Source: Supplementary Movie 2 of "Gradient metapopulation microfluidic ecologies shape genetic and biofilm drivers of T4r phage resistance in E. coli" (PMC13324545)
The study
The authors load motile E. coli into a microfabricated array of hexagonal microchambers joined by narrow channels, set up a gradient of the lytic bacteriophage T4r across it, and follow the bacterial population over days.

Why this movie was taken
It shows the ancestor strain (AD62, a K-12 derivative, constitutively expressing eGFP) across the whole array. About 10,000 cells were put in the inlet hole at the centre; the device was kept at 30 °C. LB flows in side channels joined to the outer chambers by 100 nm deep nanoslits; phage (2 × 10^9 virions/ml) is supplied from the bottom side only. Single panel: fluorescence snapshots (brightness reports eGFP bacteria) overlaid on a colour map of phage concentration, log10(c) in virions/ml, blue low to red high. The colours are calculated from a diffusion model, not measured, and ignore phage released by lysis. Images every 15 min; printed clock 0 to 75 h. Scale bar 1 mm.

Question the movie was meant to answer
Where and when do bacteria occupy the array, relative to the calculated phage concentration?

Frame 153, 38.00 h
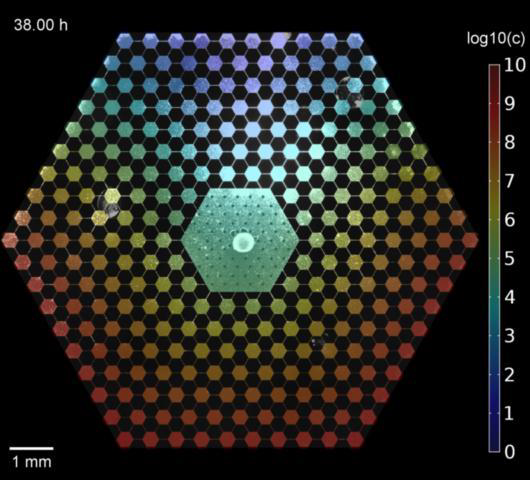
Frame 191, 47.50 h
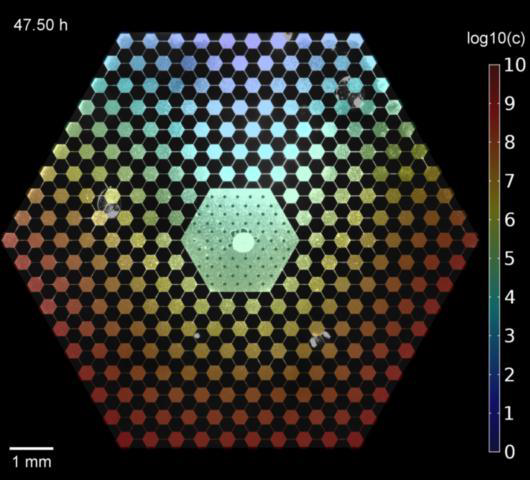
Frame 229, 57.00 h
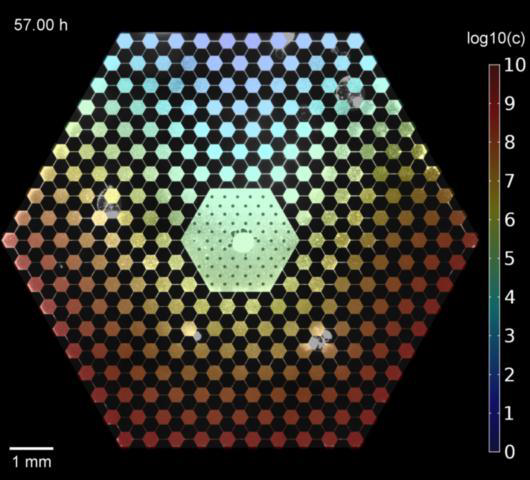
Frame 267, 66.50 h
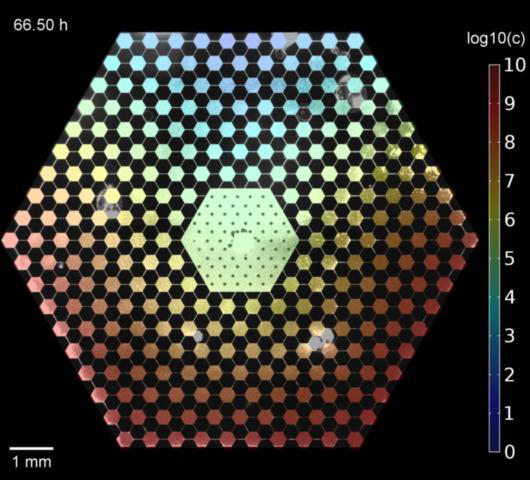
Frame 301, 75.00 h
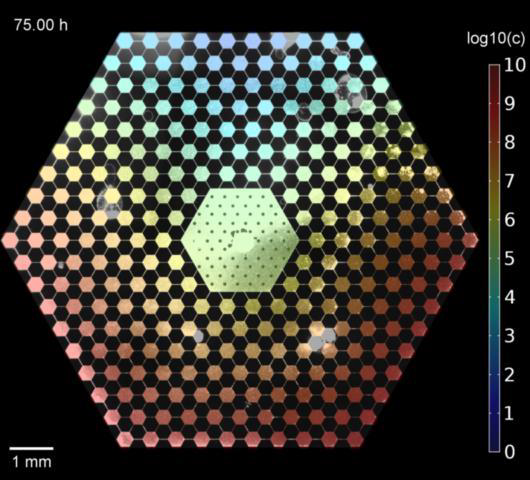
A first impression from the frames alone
A single slow dimming wave may travel inward for about 35 h at roughly constant speed. Seen: right-edge chambers dim by about 36-38 h, chambers right of centre lose their haze near 60-66 h, and a dim zone enters the central chamber from its right corner from about 60-63 h. By eye on the scale bar, the edge-to-corner distance is roughly 3 mm in about 25 h, close to the roughly 1 mm in 8.5 h measured inside the chamber; both are near 0.12 mm/h. Inference: the separate losses could be one plaque-like lysis front fed by phage released from cells, which the diffusion model leaves out. Similar speeds in channels and in the open chamber would constrain how phage is carried.

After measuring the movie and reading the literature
Dimming spreads inward, fast then slow, probably lysis
In one experiment where bacteria meet a virus that kills them, a patch of dimming starts at the right edge of the chip and reaches the centre over about a day, quickly across the outer chambers and about four times more slowly further in, so it is not one wave of constant speed, and its cause was not tested.

The question is whether the dim chambers on the right of this phage-gradient chip are stages of one slow wave moving inward. What the claim most needs, a phage or death label, a phage-free control and a replicate movie, does not exist here; 0 independent movies can test it. I measured the same experiment without its colour overlay.

The dimming is real. Thirty-eight of 55 right-side chambers lose at least a fifth of their signal against 1 of 55 mirror chambers. The image does not shift, and neighbours fall at similar times (0 of 5,000 shuffles as coherent). Half-drop time rises with distance from the single earliest chamber (rho 0.83, n=46), more than any of 2,000 shuffles that could choose their own origin. Along the midline it runs from about 41 h near the edge to 60 h beside the central chamber, whose right corner peaks at 57-60 h.

Constant speed is not supported. In 21 chambers two segments fit clearly better than one line. The outer 2 mm fall almost together (about 0.4 mm/h, poorly bounded above), the inner part moves at about 0.1 mm/h. The reader's 0.12 mm/h matches only the inner part. Central-chamber speed spans 0.10-0.21 mm/h by criterion. 'Single' is doubtful too: 19 of 26 adjacent pairs are in order, 5 of 16 inner chambers never qualify, seven chambers start falling almost at once at 61-63 h, and another group falls elsewhere at 64-65 h.

Lysis of sensitive cells with local phage release is the likeliest cause, but it is inferred. Calculated phage is the same at eight mirror pairs, though real supply may have been uneven (Fig. 1 shows directional flow). Diffusion alone, with the paper's constant, seems too slow (inference). Early edge chambers collapse within hours and near neighbours fall rather than gain. Against this, inner midline losses are only 25-48%, and emigration or physiology could contribute. Density of hosts does not explain the slowing (n=34).

The paper, all five figures and the supplement viewed, says dark areas are probably lysed cells and shows the end state in Fig. 3a,c, but I found no timing, path or speed. Related lysis zones and collapse under T4 are known (PMC7108739; PMC13674483). What is left as new is a timed, one-device description of a probable lysis zone that spreads fast, then slowly.

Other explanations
1. Several separate lysis foci rather than one front, about 45% (compatible with lysis). For: seven near-simultaneous onsets at 61-63 h over 1.8 mm near a biofilm patch; another group at 64-65 h in the upper right. Against: rows 9-10 run in sequence to the chamber corner, apart from one non-dropping chamber (row 10 x325).
2. Real phage supply not symmetric, about 20% as a contributor. For: Fig. 1a shows side-channel flow from inlets to outlets, and the model ignores any imbalance. Against: diffusion alone is too slow for the inner path, and nothing in the movie measures supply. Mirror symmetry rejects only the modelled gradient.
3. Cells swim away, about 20% for part of the loss. For: motile strain; E. coli migrate collectively through T4 (PMC13674483); right-sector sum falls only about 10% from 36 to 48 h (2300 to 2075). Against: the edge block of rows 5-8 falls from 763 to 349 between 32 and 48 h, near neighbours also fall at 35-39 h, and chambers further in only continue an earlier rise.
4. Starvation, oxygen or pressure change, about 10%. For: growth slopes change near 60-62 h in other regions; back pressure is external. Against: left chambers keep rising, bottom-left speeds up.
5. Bleaching, focus, drift or overlay artefact, under 5%: raw movie shows it, shift is zero, mirror side rises. Display saturation may hide small losses in the bright upper centre.

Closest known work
Nearest: PMC13324545 (source, opened): same pixels; calls the dark areas probable lysis, shows the end state. Left as new: only timing, order and the fast-then-slow spread in one device.
PMC11142369 (preprint, passages opened): same statement.
PMC7108739 (passages opened): lytic phage and motile host in soft agar make a sector-shaped lysis zone explained by local nutrient depletion. Same: phage, motile host, asymmetric clearing. Differs: no chamber network.
PMC13674483 (passages opened): GFP E. coli and T4 in granular hydrogel at 30 C; collapse, then a less susceptible front. Same: host, T4, GFP, collapse and recovery. Differs: phage mixed in uniformly; the tracked front is bacterial, about 17 um/min (about 1 mm/h).
PMC12510666, PMC12692476, PMC8509860 (abstracts only): plaque growth, multi-day plaque enlargement, phenotypic resistance.

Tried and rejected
- Constant-speed line: worse than two segments in rows 9-10 (AIC 30.6 v 8.4) and rows 8-11 (55.3 v 31.9).
- Host density as cause of the slowing: not supported, n=34.
- Distance correlation from a hand-picked origin (rho 0.86): replaced by the strict earliest chamber and an origin-reselecting shuffle.
- Sharp central-chamber speed: criteria disagree; an earlier plane fit with stray early pixels (0.056 mm/h) discarded.
- Modelled phage level as the trigger: equal at mirror pairs.
- Bright clusters left in dimmed chambers as a general sign: mixed in four chambers, dropped.
- Transfer of cells to neighbours: no added gain beyond the prior rise.
- Global gain change at 61-63 h: regions change slope in opposite directions; a shared physiological trigger stays possible.
- Mutant movie as negative control: too short.

